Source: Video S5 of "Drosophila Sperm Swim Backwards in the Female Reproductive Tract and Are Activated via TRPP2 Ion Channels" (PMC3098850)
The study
The authors ask what Amo, the Drosophila homolog of the ion channel TRPP2 (PKD2), does in sperm. Earlier work had shown that males need it for their sperm to be stored by the female. They compare wild type and amo mutant sperm, in dishes and inside dissected reproductive tracts of mated wild type females.

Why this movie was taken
It is a representative example of how sperm heads in the uterus were tracked to measure movement. Males carried ProtB-DsRed (sperm heads, shown magenta) and dj-GFP (sperm tails); the caption mentions only the heads here. Each tracked head is marked with a dot. The colour bar at lower right gives time within the tracking, not a signal level. The caption does not say whether these sperm are wild type or amo mutant. Live confocal imaging began within five minutes of the end of mating, at 15 frames per second; playback speed is not stated. A title card opens the file; a ruled frame surrounds the image, with no readable scale.

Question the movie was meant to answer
How do individual sperm heads move in the uterus after mating, how fast, and where are they found over time?

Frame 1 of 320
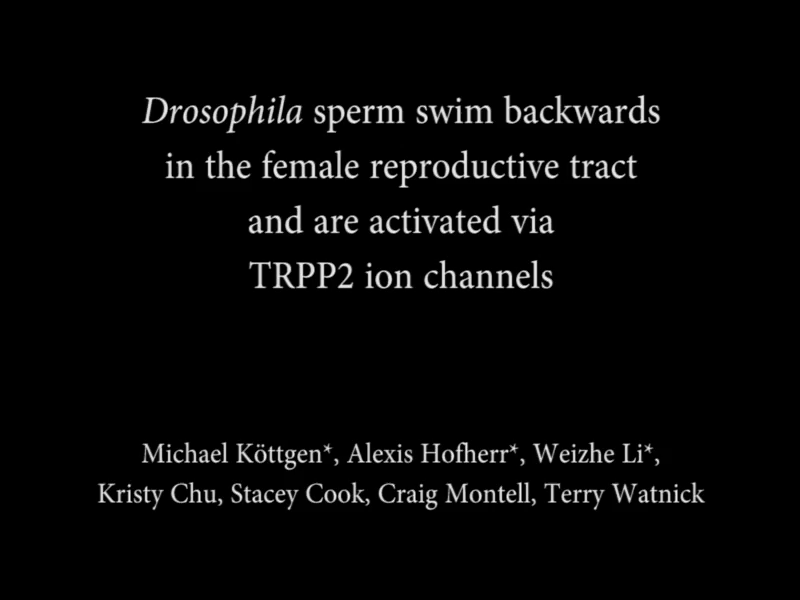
The system is a mass of Drosophila sperm newly delivered into the uterus of a mated female. Each sperm is nearly 2 mm long and almost all flagellum, with a needle-like head only about 10 µm long, so it must bend and coil to fit in the tract. ProtB-DsRed labels the head because protamine B packs the sperm DNA; dj-GFP marks the tail through a protein associated with its mitochondrial derivatives. Axonemal dynein bends the flagellum, and waves travelling along it push or pull the cell. From other work, a quarter to a third of the sperm enter the seminal receptacle and paired spermathecae, starting around the end of mating, while those left in the uterus are ejected (PMC5765343). Amo, a calcium-permeable cation channel, clusters at the tip of the sperm tail and regulates the beat; males lacking it are sterile because their sperm fail to reach storage (PMC7802972).

Tracking heads tests whether sperm propel themselves, how fast, and in which direction. A head can be pushed, pulled by its own tail, or carried by neighbours and tissue, so its path alone may not separate these.

The sperm's state is still unknown: this frame is a title card, whose claim of backward swimming and TRPP2-dependent activation is the authors' conclusion, not yet evidence from this movie.

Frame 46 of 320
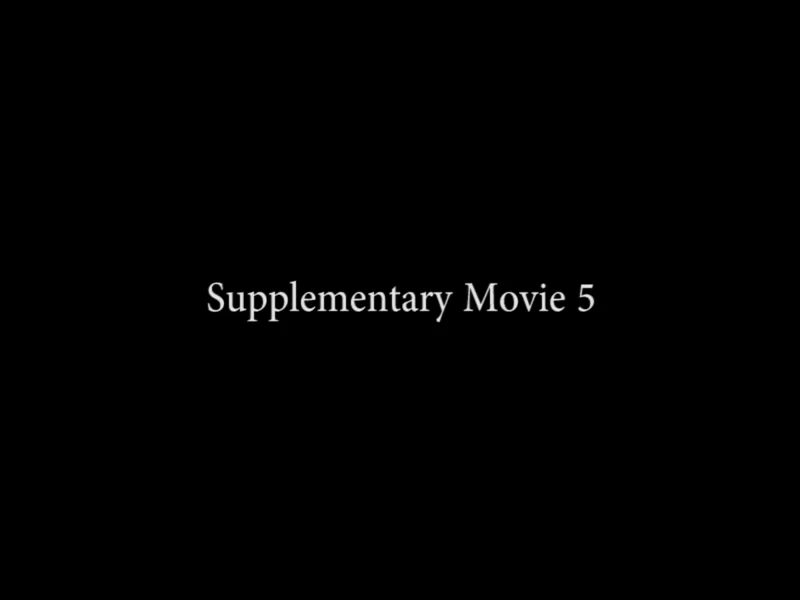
The sperm are still out of view: a second title card, naming only the movie number, has replaced the first. This interval therefore says nothing about whether the sperm in the uterus are beating, drifting or still, and the frames elapsed so far are not time in the life of the cells.

When the heads appear, a few signs would help separate the possible forces. Sperm driven by their own flagella should move at differing speeds and in differing directions, even beside one another, whereas a uterine contraction should shift neighbouring heads together. Tightly packed sperm could fall between these, because bundled flagella can drag each other along. Heads that only jitter in place would suggest weak beating or tails held fast in the mass. Direction of swimming will be harder to judge, since a head's path shows tail-first travel only if its attached tail can be seen leading.

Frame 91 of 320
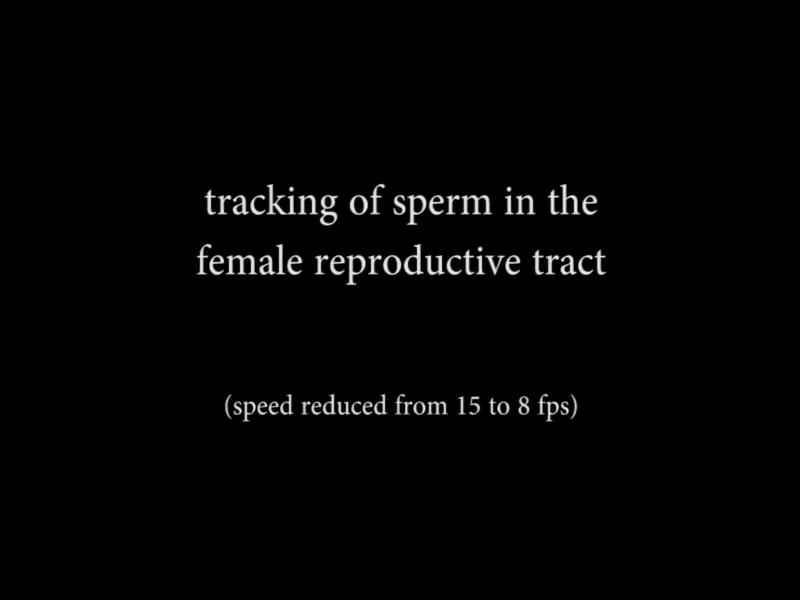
The sperm are still not shown; a third title card has appeared, so there is no new evidence on how they move. It does settle the playback: images taken at 15 per second are replayed at 8, so living sperm heads travel nearly twice as fast as they will appear to.

That sampling limits which processes the tracks can reveal. Images come about 67 ms apart, so a head's net travel over several images can be followed, but flagellar beating faster than about seven cycles per second would be undersampled, and the beat that Amo probably tunes could not be read reliably from head position alone. The remaining clip probably covers only seconds of sperm life, too short to follow the journey into storage, which takes many minutes. It can test whether sperm are moving and how fast, but not whether they end up stored.

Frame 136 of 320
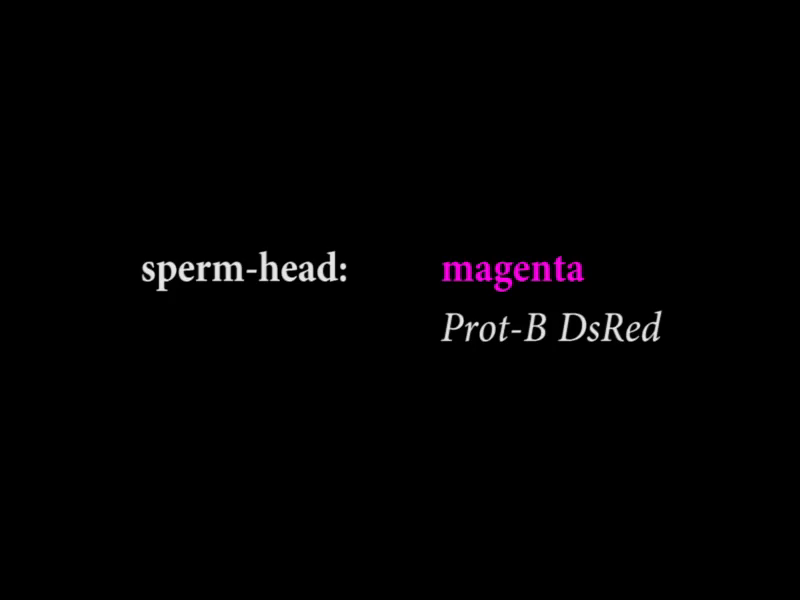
The sperm remain out of view: this card names only the head marker, ProtB-DsRed, so nothing new is learned about how they move.

The card does narrow what the coming images can show. If only heads are displayed, each sperm will be reduced to its condensed nucleus, well under one percent of its length, while the flagellum that generates the force stays unseen. Protamine-packed chromatin is compact and, in mature sperm, transcriptionally silent, so ProtB-DsRed should act as a stable position tag; a change in its brightness would more likely mean a head tilting or leaving the focal plane than a change in the cell's activity. A needle-shaped head can reveal the axis along which it slides, but not which end bears the tail. Without dj-GFP, tail-first swimming probably cannot be confirmed here, and head speed will be the more secure reading.

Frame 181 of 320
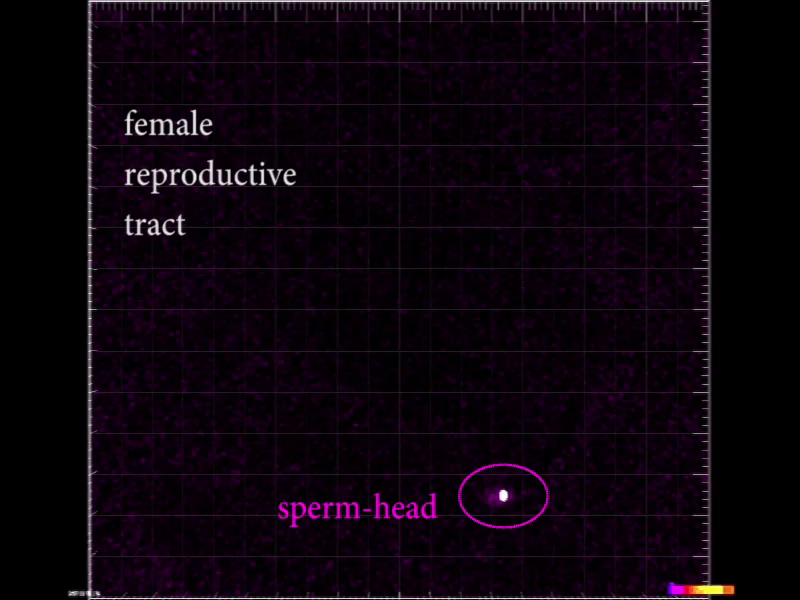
A single sperm head now lies in the imaged part of the female tract, and its ProtB-DsRed signal is only a faint smudge beside the tracking dot, which is an added marker. That weak, blurred signal probably means the needle-like nucleus is tilted out of the thin optical section or slid during the exposure; one image cannot separate these, and no movement has been shown yet.

No other head stands out above background. A mating delivers far more sperm than this, so the rest are probably above, below or outside this section, and the apparently empty space may be full of unlabelled flagella and seminal fluid. My earlier plan to compare neighbouring heads therefore cannot be applied here: with one head, self-propulsion and carriage by tissue or other sperm are harder to tell apart. Neither the uterine wall nor the storage-organ openings are visible, so any path will give speed and shape, but not direction toward storage.

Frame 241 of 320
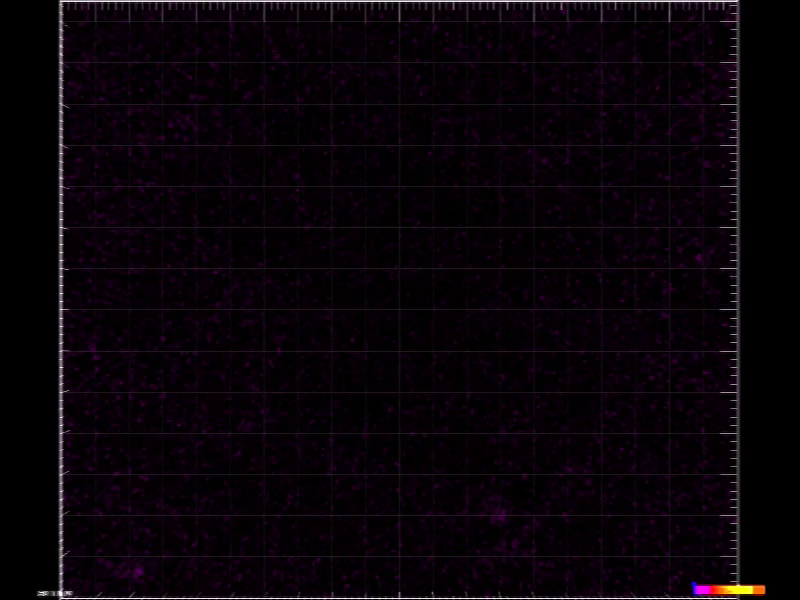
The recorded sequence begins here with the sperm head only just entering the imaged section, rather than leaving it. The previous picture was a held still taken from a moment slightly later in the same recording, so the missing tracking dot does not mean that a followed head has slipped away. ProtB-DsRed shows a weak diffuse patch about half a head length short of where the head lay in that still, as expected for a needle-like nucleus still mostly outside the thin optical section or tilted through it.

That displacement fits a sperm moving into view within roughly a tenth of a second, but one blurred patch gives no reliable speed, and a beating flagellum, a neighbouring tail or a shift of the uterine wall could each bring it into the plane. A second weak patch lies far to one side and may be another sperm out of focus; both are close to background. Self-propulsion therefore remains unshown, as does any direction toward storage.

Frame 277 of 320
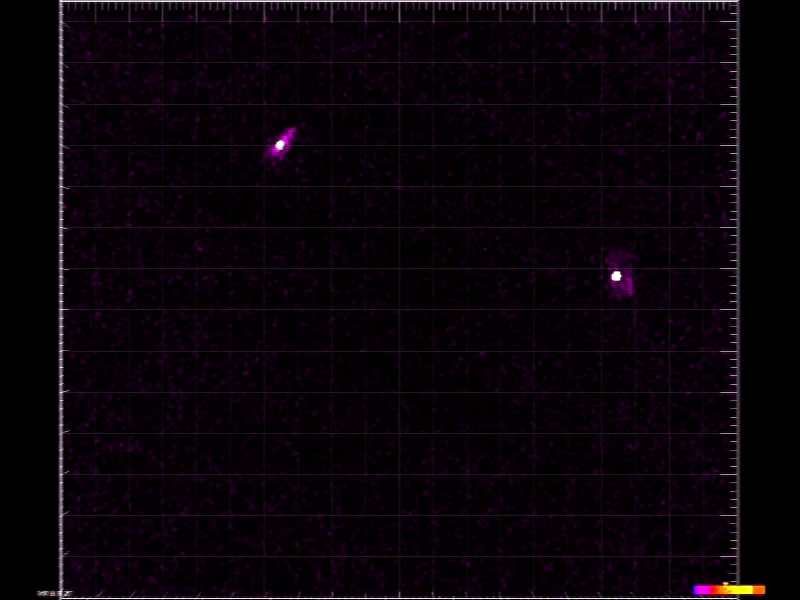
A sperm head is now gliding through the uterus along a smooth curve, its needle-like nucleus lying roughly along its path while in focus, as expected if its flagellum drives it. It starts slowly as it sharpens, then covers about 0.4 head length per image without pausing. With images 67 ms apart and a head about 10 µm long, that is roughly 60 µm per second, with single steps ranging about twofold. Its ProtB-DsRed signal later dims and spreads as it turns, probably because it tilts or slides out of focus.

A second label has risen into focus far away. It recently advanced less than half as far, on a course about 30 degrees from the first. Unequal pace argues against the uterine wall carrying both as a unit, so self-propulsion gains support, though their shared direction leaves room for local flow or dragging by unseen neighbours.

A faint, thin line appears behind the first head, offset from the path it took, and stays almost in place as the head moves on. It may be a flagellum, weakly visible beside the head label, but whether it belongs to this sperm, which would then be swimming head-first, or to a neighbour cannot be told. Swimming direction remains unknown.

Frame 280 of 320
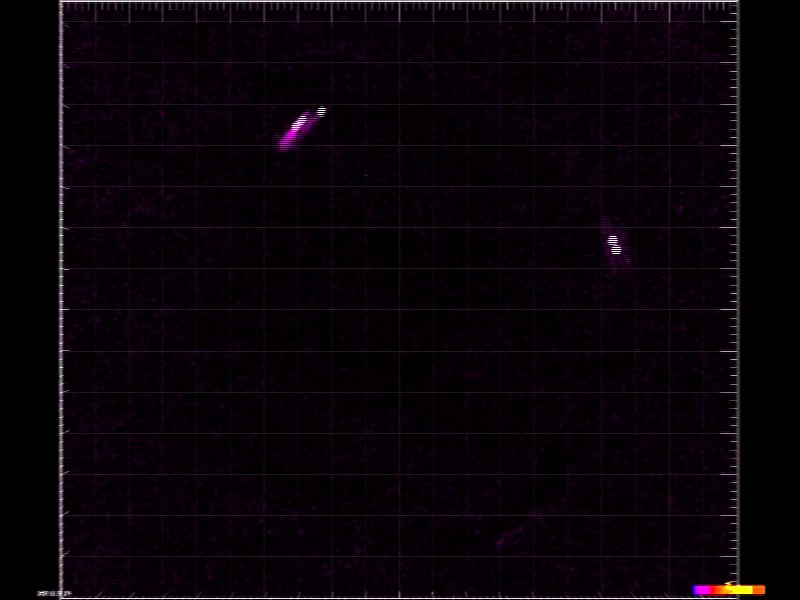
The label that recently came into focus is probably two sperm lying almost on top of each other and starting to separate. Its ProtB-DsRed patch broadens, then stretches along its path and carries more than one tracking dot. What looks like one head taking long steps is therefore partly a second head sliding out ahead of the first, and no speed can be given for either yet. Sperm could come to lie this close by following the same channel between unseen tails, or by chance overlap in projection.

The sperm that was gliding earlier continues at about half a head length per image, near 70 µm per second. Its dot makes one long step and one short one, but its dim nucleus advances more evenly, so it has not clearly slowed. All the heads share a component of direction, so local flow or tissue shift could contribute, although their courses differ.

The faint thin line seen behind the first sperm reappears briefly near its old place. It could be a stretch of tail or another head just outside the section.

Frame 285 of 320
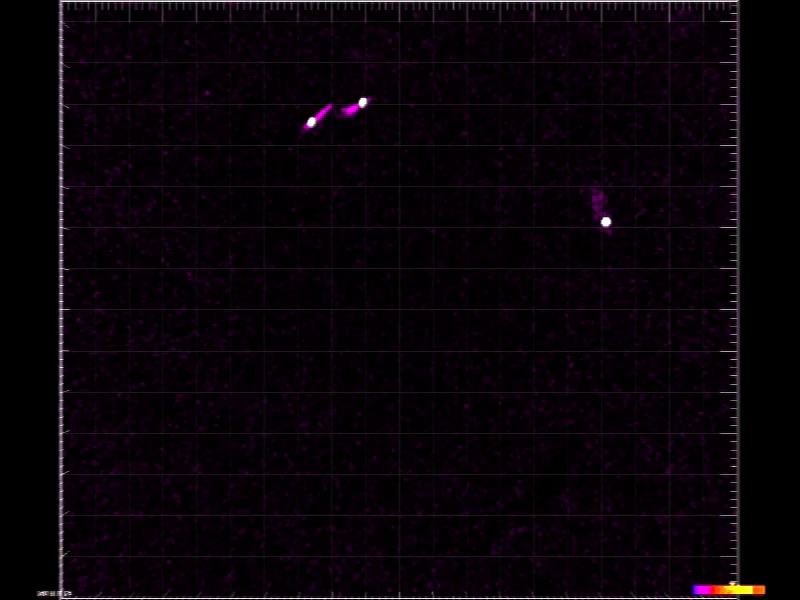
Two sperm heads now travel almost nose to tail and separate as they go, suggesting that each has its own drive or drag even when they share nearly the same path. Their ProtB-DsRed labels lie almost end to end, then a gap opens: the leader slides lengthwise and veers, while the follower advances more slowly behind it. In the last image step the leader covers about 0.4 head length and the follower about 0.3, roughly 60 and 45 µm per second on the same assumed head length.

The follower's dot finally steps back, but its nucleus keeps advancing, so the sperm has not reversed. The distant head's dot also stalls while its dim label moves onward, so that sperm has not stopped.

Following one another could reflect aligned flagella, a shared channel or local flow, and their unequal speeds make rigid carriage by the uterine wall unlikely. Without tails, forward and backward swimming remain indistinguishable.

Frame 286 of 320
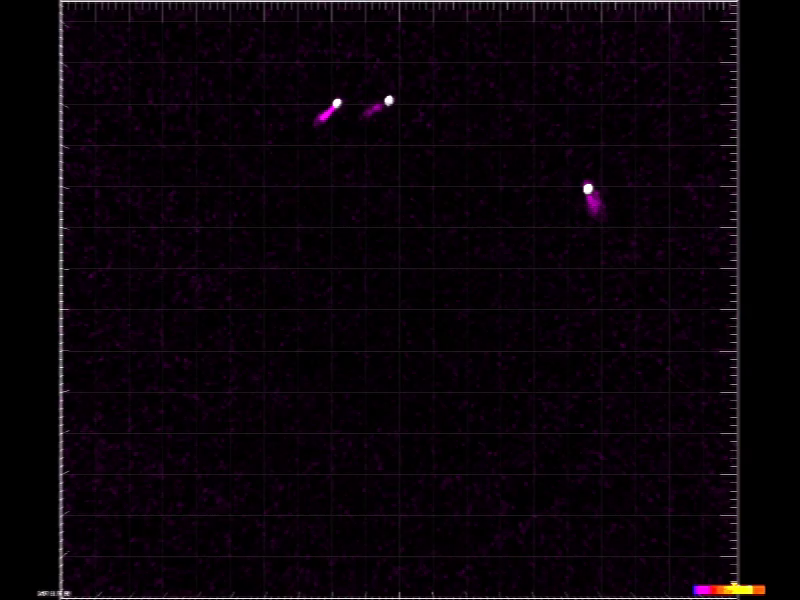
The two sperm that travel in file are still separating. The leader's nucleus advances about 0.6 head length, twice as far as the follower's, and the gap between them widens, which supports separate drive or drag. The follower's needle-like nucleus slides along its own axis, as expected if force from its flagellum acts lengthwise through the head. The leader moves slightly oblique to its axis, perhaps because it is turning, and its ProtB-DsRed signal weakens, probably as it tilts or leaves the optical section.

The distant sperm keeps moving too: its nucleus shifts by about a third of a head length, partly sideways, while its label strengthens as it comes into focus. Its much larger apparent jump is only the dot switching from one end of the nucleus to the other. The follower's dot switches ends as well, making the slower sperm look faster. Dot steps alone therefore misstate short-term motion, and the leader's step here, near 90 µm per second, is safer treated as one fast moment than as its usual pace.

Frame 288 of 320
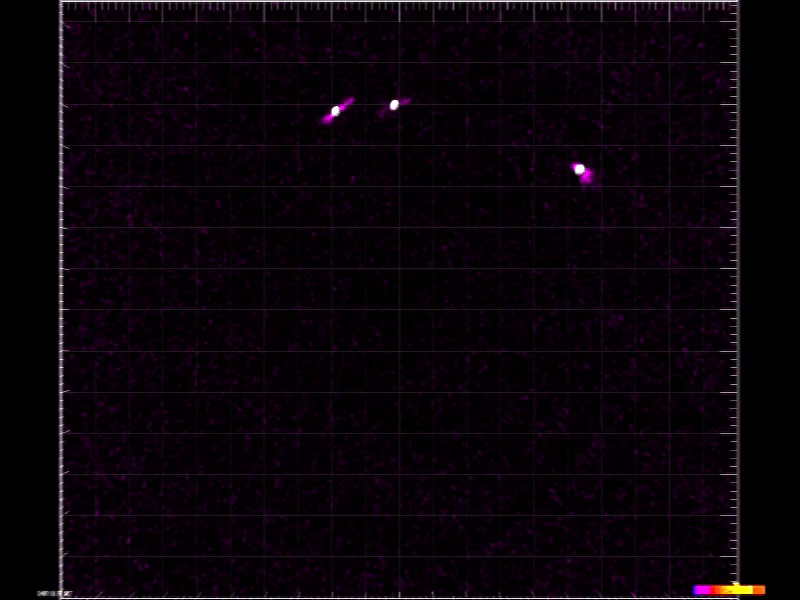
The distant sperm is speeding up and turning. Its nucleus advances about 0.7 head length in one image step, near 100 µm per second and farther than either sperm in the file, and swings to a new angle while its label shortens. The sperm is probably turning, and perhaps tilting through the optical section, as uneven bending of its unseen flagellum redirects the head.

The two filing sperm keep sliding nearly along their own axes, the leader covering about twice the follower's distance. They head toward the distant sperm's side of the field while that sperm veers toward theirs. These converging paths make a single current or rigid shift of the uterine wall unlikely to explain all three, which strengthens the case for separate flagellar drive, though pulling by unseen tails remains possible.

The follower's nucleus advances although its dot slips back toward mid-head, so it has not reversed. Which end bears the tail is still unknown.

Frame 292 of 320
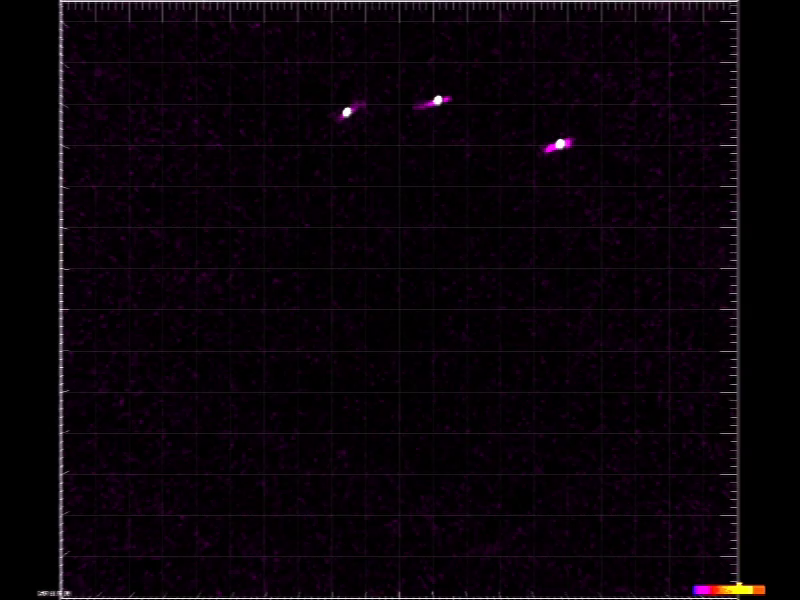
The distant sperm is still turning, and its head now travels more sideways than lengthwise. The needle-like nucleus swings through more than half a right angle while its path changes little. The end nearer the other sperm curves inward as the opposite end sweeps wider, like a skid. Lengthwise thrust alone would not produce this. A bend in the unseen flagellum probably levers the head around, although a neighbouring tail could be dragging it. Its label also lengthens, as if the nucleus is lying flatter in the optical section.

The leader advances steadily by about one head length over two image steps, roughly 70 µm per second, sliding almost along its axis. The follower manages roughly a third as much, so it keeps falling behind. It is already slow before its ProtB-DsRed signal fades, so loss of focus does not explain the whole lag; weaker propulsion or greater drag could. The leader and distant sperm draw closer while the follower lags, again arguing against one shared current.

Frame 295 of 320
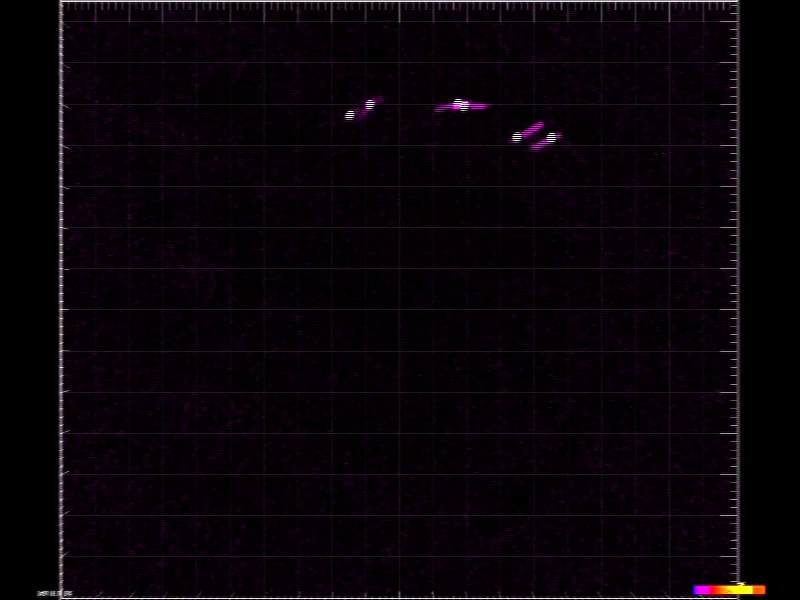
The distant sperm is still being swept more sideways than lengthwise, but its turn has nearly finished: its nucleus rotates only about 10 degrees and its path stays within about 20 degrees of its earlier course, lying some 55 degrees off the head's axis. The flagellum joins one end of the head, so a bend travelling along it probably carries the head sideways; a neighbouring tail pushing across it could do the same. Its nucleus moves about half a head length in the last step, and the larger leap of its dot, which makes the path seem to bend sharply, is another switch of ends.

The leader keeps sliding lengthwise as its axis levels, covering nearly one head length again, while the follower, still faint, manages roughly half that. The follower's late dot jump overstates its speed. Leader and distant sperm close from about three to one and a half head lengths apart, one gliding and one sweeping sideways, which fits separate flagellar forces better than shared flow. They have not visibly touched, and their swimming direction remains unresolved.

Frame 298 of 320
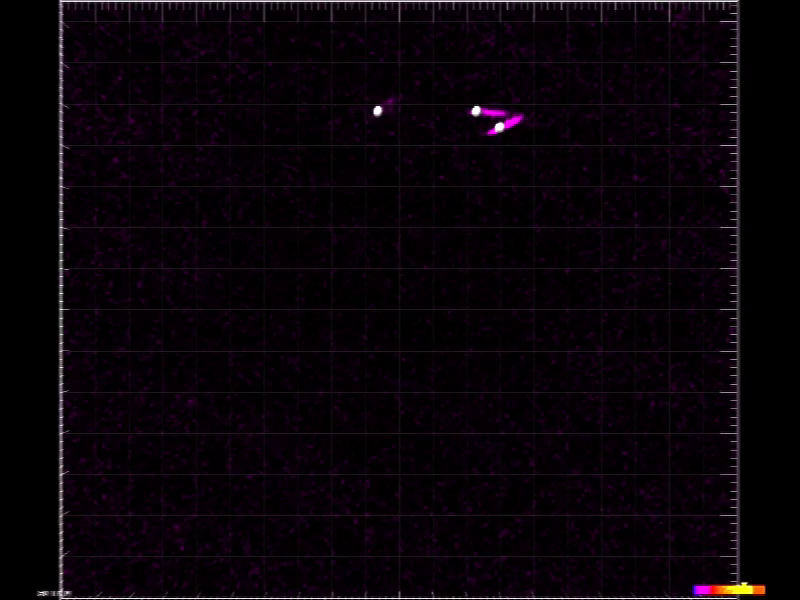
The leader and the distant sperm are passing at very close range, moving in nearly opposite directions, so no common current or wall shift could carry both. Their centres close from roughly one and a half to about half a head length apart, and the leading end of the leader's nucleus almost reaches the distant nucleus. Both ProtB-DsRed labels stay sharp, so the heads probably lie at similar depth, but contact is not shown.

The leader still slides about half a head length nearly along its axis, which tips slightly toward the other sperm. Over this one image step that is roughly 75 to 80 µm per second, close to its recent pace. The distant sperm goes about as far without visible rotation, and its travel is oblique to its axis rather than broadside. A flagellar bend displacing the whole head could do this, as could traction from a neighbouring tail.

The follower's label is nearly lost as it probably leaves the section; its pace is now unreliable.

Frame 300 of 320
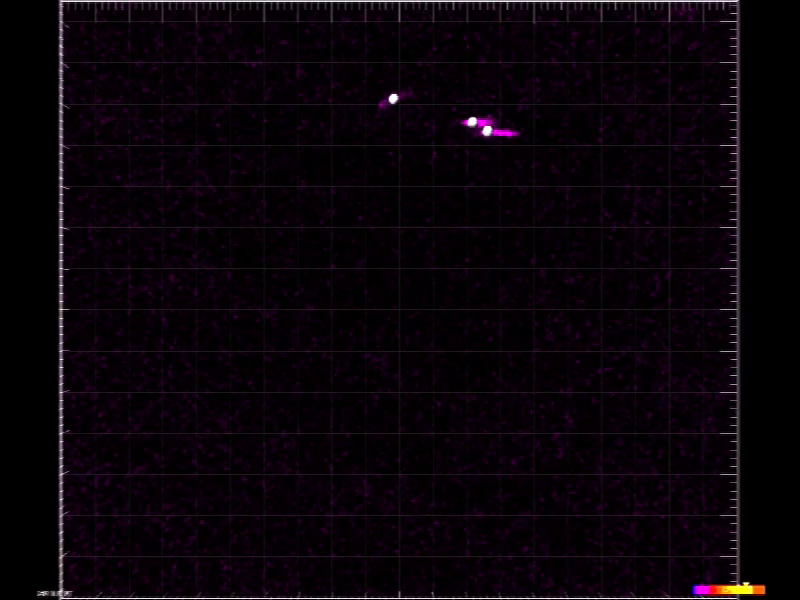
The leader and the distant sperm now lie almost side by side, their needle-like nuclei nearly parallel and overlapping end over end. Last interval they were angled, so at least one head has rotated within this step, probably levered by a flagellar bend or aligned by crowding between the heads and unseen tails.

Their identities can no longer be followed securely. If each kept its heading, the distant sperm slid on past by about three-quarters of a head length while the leader was displaced largely sideways, keeping its tilt, and the two crossed. If instead they kept their order, the leader was pushed back and aside. I favour crossing, because it needs no sudden reversal, but ProtB-DsRed marks all heads alike. Both accounts include sideways displacement, which lengthwise thrust alone would not give. Contact remains unproven.

The follower's label is still faint but slightly longer, so it has not left the optical section. It appears to advance only slightly along its axis; its dot's larger step partly reflects a shift from the nuclear end to mid-head.

